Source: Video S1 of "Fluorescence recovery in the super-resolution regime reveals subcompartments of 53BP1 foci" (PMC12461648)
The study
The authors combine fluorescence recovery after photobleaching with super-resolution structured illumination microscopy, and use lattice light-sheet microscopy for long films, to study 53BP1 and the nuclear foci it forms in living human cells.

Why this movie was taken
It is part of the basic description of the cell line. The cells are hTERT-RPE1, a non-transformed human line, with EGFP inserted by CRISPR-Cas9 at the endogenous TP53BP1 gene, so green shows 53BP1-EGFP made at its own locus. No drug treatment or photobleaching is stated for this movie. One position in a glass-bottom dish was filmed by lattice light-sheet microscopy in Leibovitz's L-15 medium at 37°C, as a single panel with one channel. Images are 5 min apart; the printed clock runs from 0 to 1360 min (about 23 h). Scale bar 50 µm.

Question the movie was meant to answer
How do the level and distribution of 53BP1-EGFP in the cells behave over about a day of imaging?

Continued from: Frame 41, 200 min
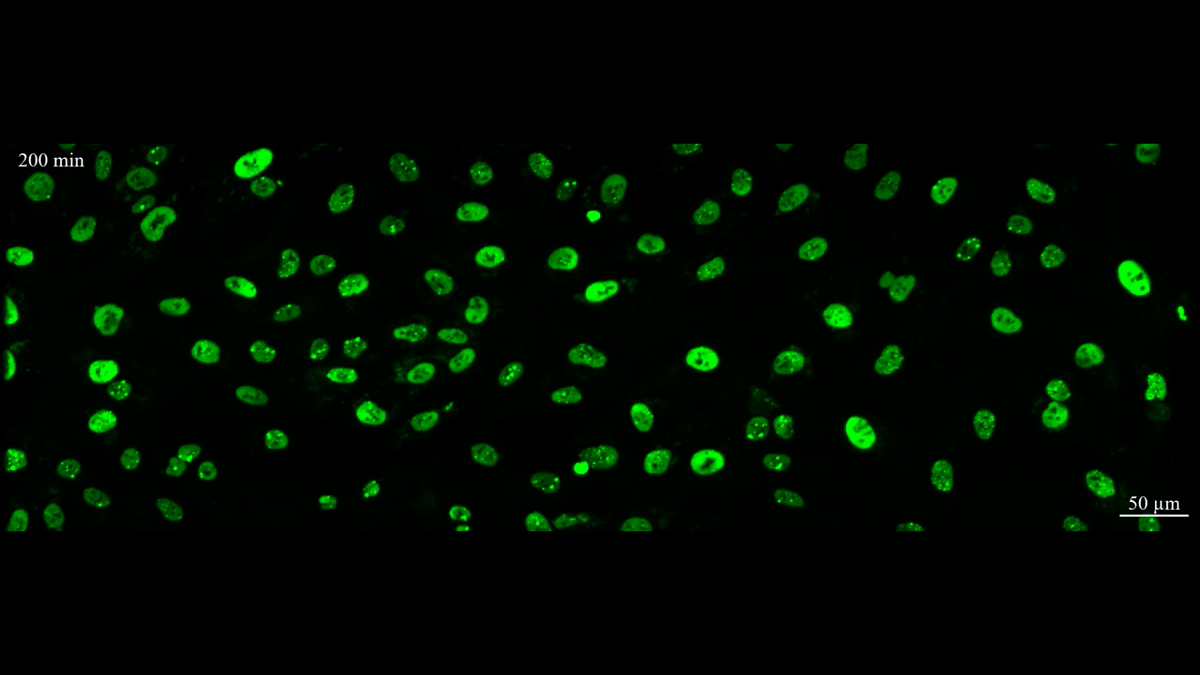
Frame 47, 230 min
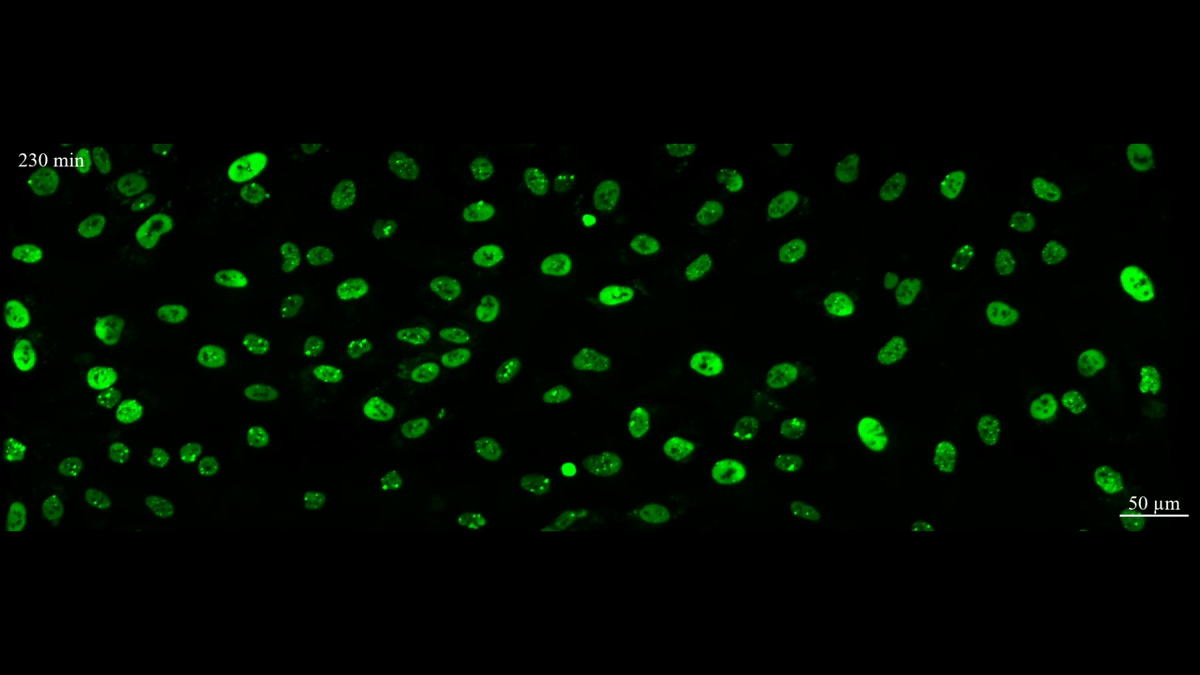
The culture spends this half hour in interphase: the recent daughters settle into early G1, and no cell disperses its 53BP1 as it would on entering mitosis. Near the lower edge, the two daughters of the spindle-shaped cell move from about 33 to 58 µm apart. Their nuclei grow by about half, from roughly 110 to 165 µm², and keep bright foci in a dimmer nucleoplasm, consistent with G1 cells spreading and migrating with 53BP1 on inherited lesions.

In the foci-rich neighbours of the ragged cell, and in the nucleus below them, the large assemblies stay recognisable throughout. They therefore last much longer than the minutes a focus takes to form, though individual molecules may still exchange. The ragged cell remains a faint, grainy remnant without nuclear recovery, supporting cell death.

Right of centre, a small smooth nucleus that has been pressed against a larger one comes free and retains its 53BP1. The two were already apart at the start of the film, so it is not a new bud or micronucleus; it is a small neighbouring nucleus or the second nucleus of one cell. Two intense, featureless round bodies persist, possibly condensed nuclei of dead cells.

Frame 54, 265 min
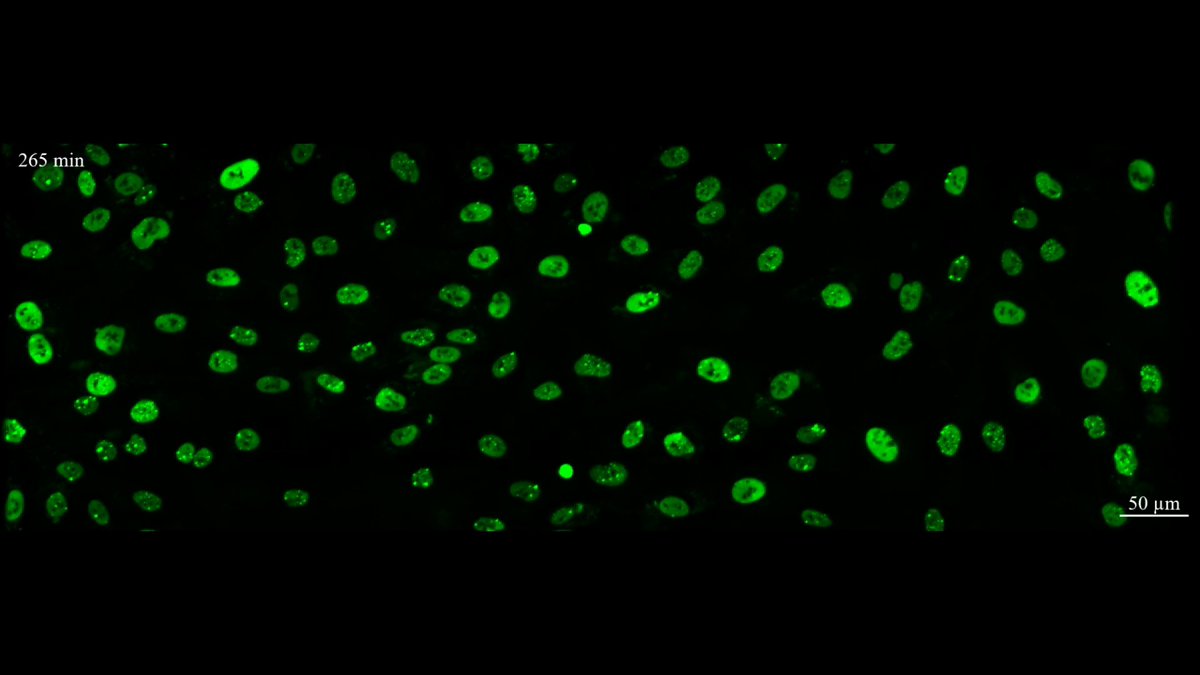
The culture stays in interphase for another 35 min: no cell releases its nuclear 53BP1 into the cytoplasm, so no clear mitotic entry occurs. In the right-hand neighbour of the ragged remnant, the nucleus moves away and stretches while its large foci remain grouped at one side. The assemblies are therefore carried with the nucleus as it deforms, as expected if they are anchored to chromatin. The ragged cell still does not recover.

A bright nucleus above centre, smooth apart from its dark nucleolar patches, gains bright spots at one end from about 255 min. New 53BP1 recruitment to damage is possible, but so is patchiness before prophase or rotation through the imaging plane. Toward the right edge, two neighbouring cells migrate from roughly 20 to more than 50 µm apart; the brighter nucleus becomes more compact and notched, a shape that alone does not prove prophase.

The small smooth nucleus right of centre stays beside its larger partner as both drift, modestly favouring two nuclei in one cell over a passing neighbour.

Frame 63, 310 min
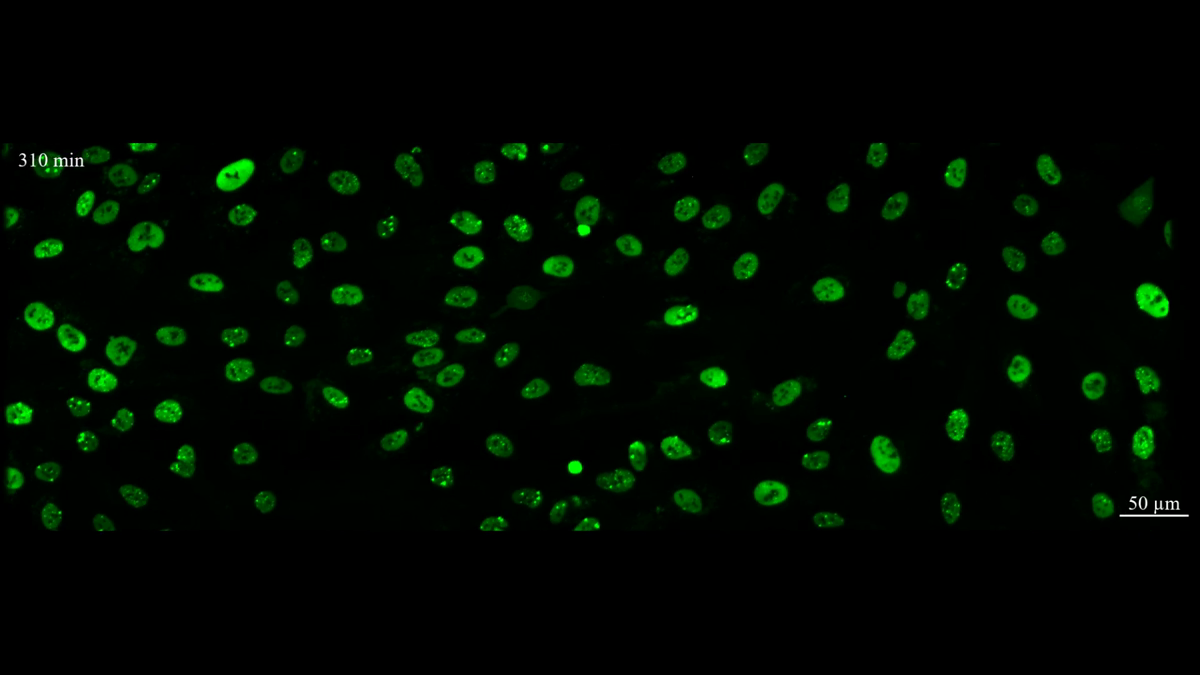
Two cells enter mitosis, ending roughly an hour without a clear entry. Near the upper right corner, a nucleus shrinks from about 290 min and by 305 min its 53BP1 fills a still-spread, pointed cell. The other cell lies above and left of centre; its nucleus turns patchy around 290 min, contracts into a small bright body by 295 to 305 min, and by 310 min has released its 53BP1 through a dim cell that is already nearly round, with thin tails. Visible contraction thus precedes envelope breakdown by some 10 to 20 min, while the timing of rounding differs between cells: one loses nuclear confinement while still spread, the other almost fully rounded.

The bright nucleus with spots at one end and the notched one toward the right edge both keep their 53BP1 nuclear, which weakens prophase for each. A bright nucleus just right of centre shrinks by about a third, from roughly 300 to 200 µm², between 285 and 305 min and then loses its dark nucleolar patches. Early prophase is possible, but so is the collapse of a failing nucleus.

In the lower-left foci-rich nuclei, large foci remain recognisable for all 45 min as the nuclei turn and drift, again favouring stable, chromatin-anchored assemblies.

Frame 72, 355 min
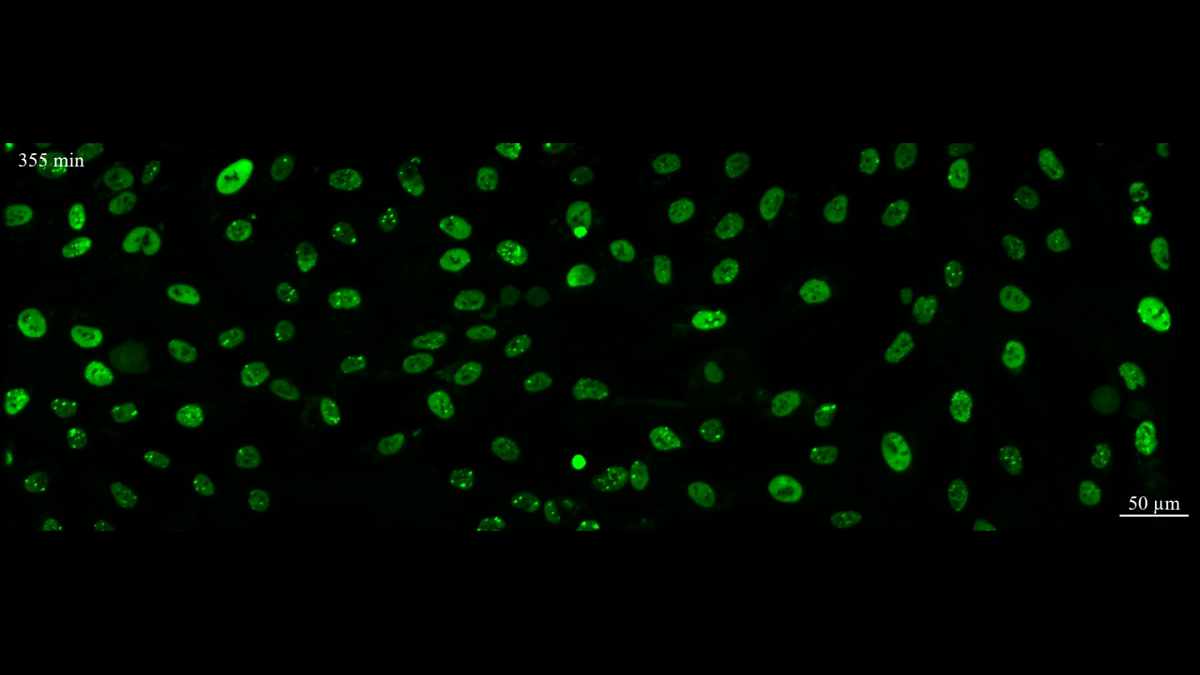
Mitosis continues in a cluster, with two cells dividing and two more entering. The upper-right cell splits by 330 min, about 25 min after releasing its 53BP1, and by 340 min its daughters show the first concentrated patches, so nuclear re-import again follows within about 10 min of division. The cell above and left of centre stays dim and round through 340 min, and splits only by 350 min, roughly 40 min after envelope breakdown.

Meanwhile a lobed nucleus at the left contracts until 340 min, is already leaking at 345 min, and by 350 min its 53BP1 fills a spread, angular cell that is rounding by 355 min. A lower-right nucleus compacts from 320 to 330 min, releases its 53BP1 by 335 min and is a dim round cell by 340 min.

The compact nucleus just right of centre behaves differently. It turns uniform, then loses about two-thirds of its 53BP1 signal between 305 and 355 min while shrinking further, to about 155 µm². A faint haze appears in its flat, spread cytoplasm and processes, and the cell never rounds. Prophase is therefore unlikely; nuclear rupture in a failing cell fits better, with much of the leaked protein diluted or degraded.

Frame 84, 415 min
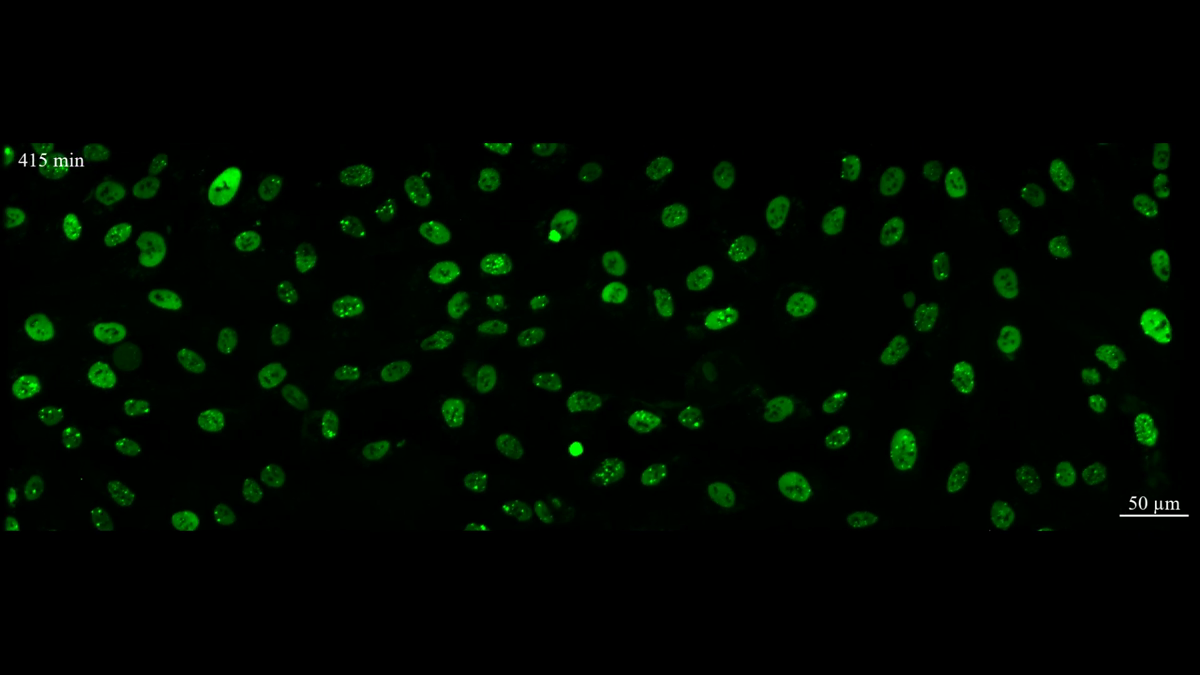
Two cells finish mitosis while a third stays arrested in it. The daughters of the cell above and left of centre are dim at 355 min, gather 53BP1 into patches by 365 min and hold compact, bright nuclei by 375 to 385 min. These then round out, and spots stand out in a dimmer nucleoplasm, again resembling early-G1 foci. The lower-right cell elongates at 365 min and is two cells by 370 min, about 35 min after it released its 53BP1, and refills two small nuclei by 385 min. The left-hand cell, by contrast, remains one round cell with diffuse 53BP1 at 415 min, at least 65 min after envelope breakdown. Its checkpoint is probably unsatisfied, making it the second long delay among mostly faster divisions.

The leaking cell right of centre never rounds. Its nucleus shrinks to about 115 µm² and its 53BP1 falls to roughly 15% of the level at 305 min, without a matching rise in the cytoplasm. This favours a dying cell with a ruptured, shrunken nucleus, with 53BP1 lost or degraded. In foci-rich interphase nuclei, the larger assemblies persist through the hour.

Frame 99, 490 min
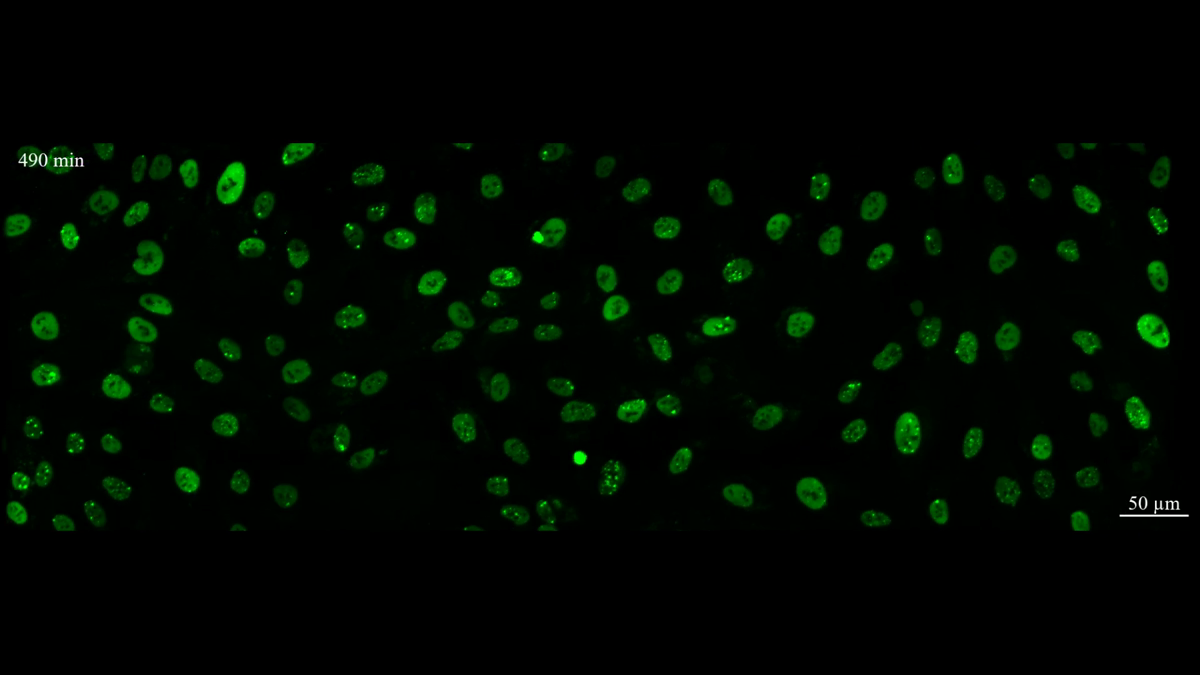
The long-delayed cell at the left finally leaves mitosis. It stays round with diffuse 53BP1 through 465 min, is pinched into two lobes at 470 min, and shows a dark cleft between them at 475 to 480 min. From 485 min grainy 53BP1 patches appear at the two far ends and strengthen by 490 min. Division and the start of nuclear re-formation explain this, with import first visible about 15 min after the pinch, although ragged patches could also reflect fragmented nuclei or poor chromosome segregation. Since its envelope had broken down by 345 to 350 min, mitosis lasted about two hours, beyond the 90 min or so reported to trigger p53-dependent arrest through 53BP1 and USP28 (PMC10702821). Its daughters are therefore candidates for G1 arrest, unlike those of the first delayed cell, but nothing here shows that yet.

Among the small foci-rich nuclei below it, two keep their large foci throughout, whereas a third loses most of its foci between 415 and 490 min while keeping diffuse nuclear 53BP1. Repair, or the dissolution of G1 bodies known to occur in S phase, could explain this, though foci may also have turned out of focus.

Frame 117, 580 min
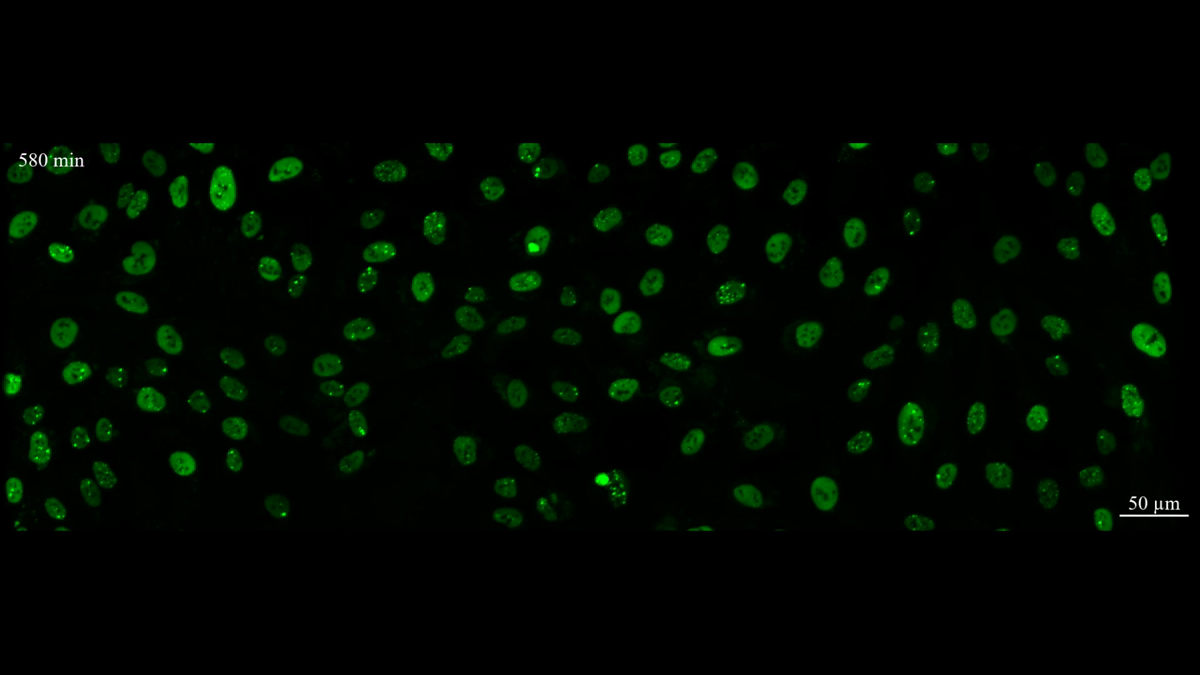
The long-delayed cell completes its division into two daughters with whole nuclei, so fragmentation now looks unlikely. The grainy 53BP1 patches tighten by 505 min and become small, spotted nuclei by 520 to 535 min. These round out and move from roughly 15 to 30 µm apart by 580 min. Their cytoplasm takes about 40 min from division to clear, against 20 to 30 min in the faster divisions, perhaps because envelopes re-formed poorly or import was weak. Each daughter keeps a few large foci in a dim nucleoplasm, consistent with 53BP1 on lesions carried through, or caused by, the two-hour mitosis. Whether they arrest cannot yet be told.

Two more cells come out of mitosis at the upper edge. Near the upper right corner, a dim body slides into view by 495 min and concentrates its 53BP1 into one compact nucleus from 505 min, clearing its cytoplasm by about 525 min; its sister is not in view. Above centre, another dim body at 515 to 550 min gives a small spotted nucleus at 555 min.

The small nucleus that had lost its foci shows spots again by 550 min, which weakens S-phase dissolution and favours rotation out of focus or new foci. Below centre, the presumed dead-cell body comes to rest against a foci-rich nucleus; engulfment is possible but unproven.

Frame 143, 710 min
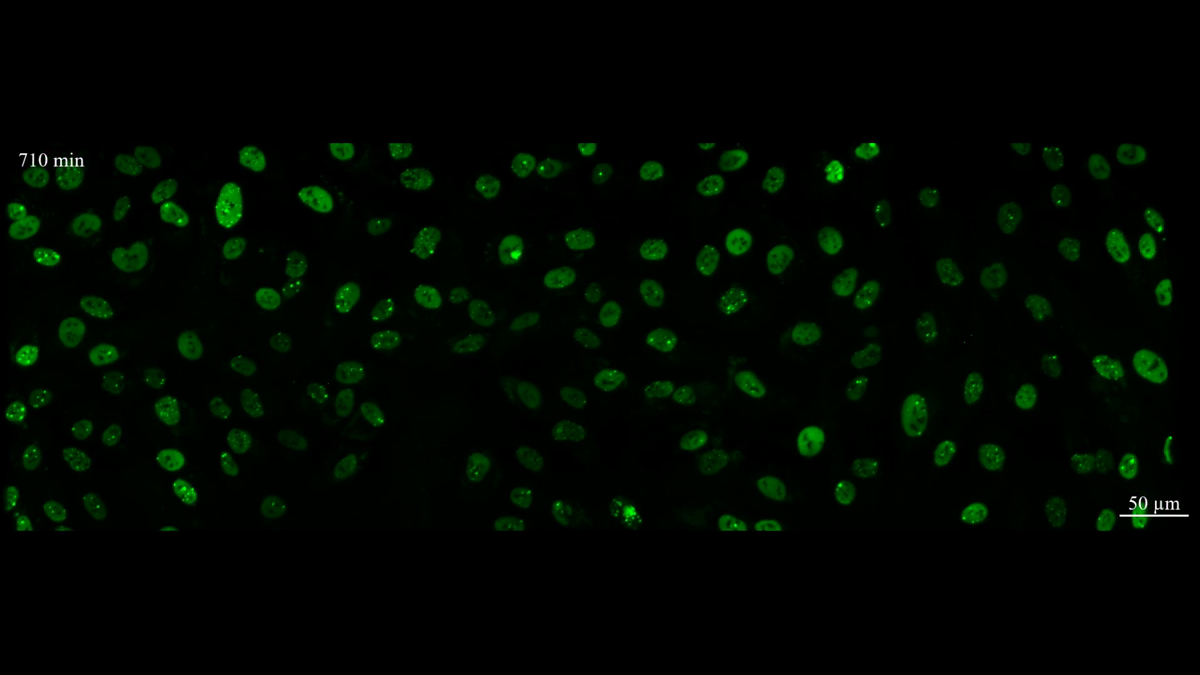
One cell at the upper edge, right of centre, passes quickly through mitosis. Its nucleus is compact and bright by 625 min, and at 630 min its 53BP1 fills the whole, still-spread cell. It rounds by 640 min and is splitting by 655 min, about 25 min after release. By 670 min 53BP1 is concentrated in a bar in each daughter, and by 690 min in two small, intense nuclei. This late division is as fast as the quick earlier ones and argues against light stress building up.

In the upper left, a large bright nucleus keeps many foci, and a smoother bright nucleus beside it carries a few spots at its tip from 580 to 710 min. Neighbouring nuclei keep large foci throughout, so in most of these cells the number of occupied lesions changes little over two hours.

The probable daughters of the long-delayed cell stay small and dim with few foci; arrest remains undecided. The presumed dead-cell body now overlaps the foci-rich nucleus and moves with it. It may have been engulfed or simply stuck to the cell; it dims, but so does the whole field, so breakdown is not shown.

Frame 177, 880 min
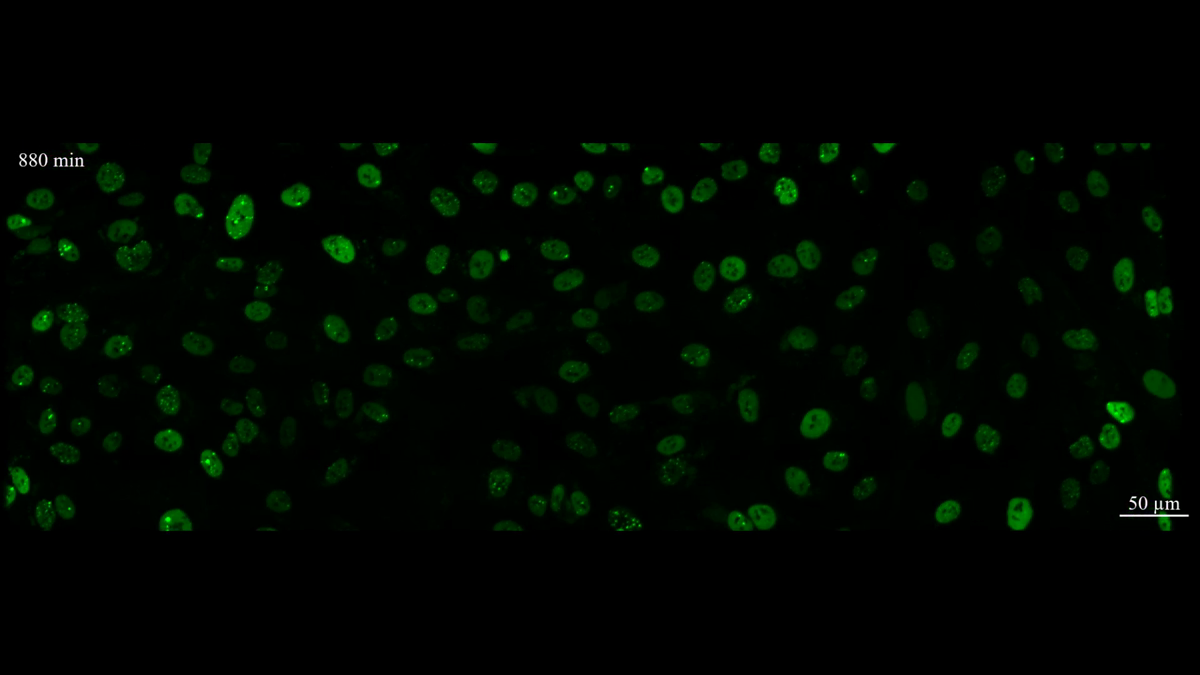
A cell near the upper left edge passes through mitosis while most others stay in interphase. Its nucleus contracts by 830 min, at 835 min its 53BP1 fills a dim, angular cell, and at 875 min a furrow pinches it, about 40 min after release. At 880 min the two daughters are still dim, with no nuclear 53BP1.

53BP1 foci change in opposite directions from nucleus to nucleus. Left of centre, a nucleus with several large foci loses most of them by 815 to 880 min but keeps its diffuse 53BP1. Repair or S-phase dissolution could explain this, as could foci rotating out of focus. A notched, fairly smooth nucleus in the upper left instead becomes speckled from about 745 to 780 min and stays so, suggesting new recruitment to damage.

Two very large nuclei fail differently. The tall one right of centre loses its nucleolar pattern between 840 and 880 min and more than half of its 53BP1, which spreads only faintly into flat cytoplasm; one near the right edge also turns uniform by 880 min. Neither rounds, so nuclear rupture or death is likelier than prophase.

The presumed dead-cell body slides out of view across the lower edge by about 865 min with part of its host nucleus, so its fate is unknown.

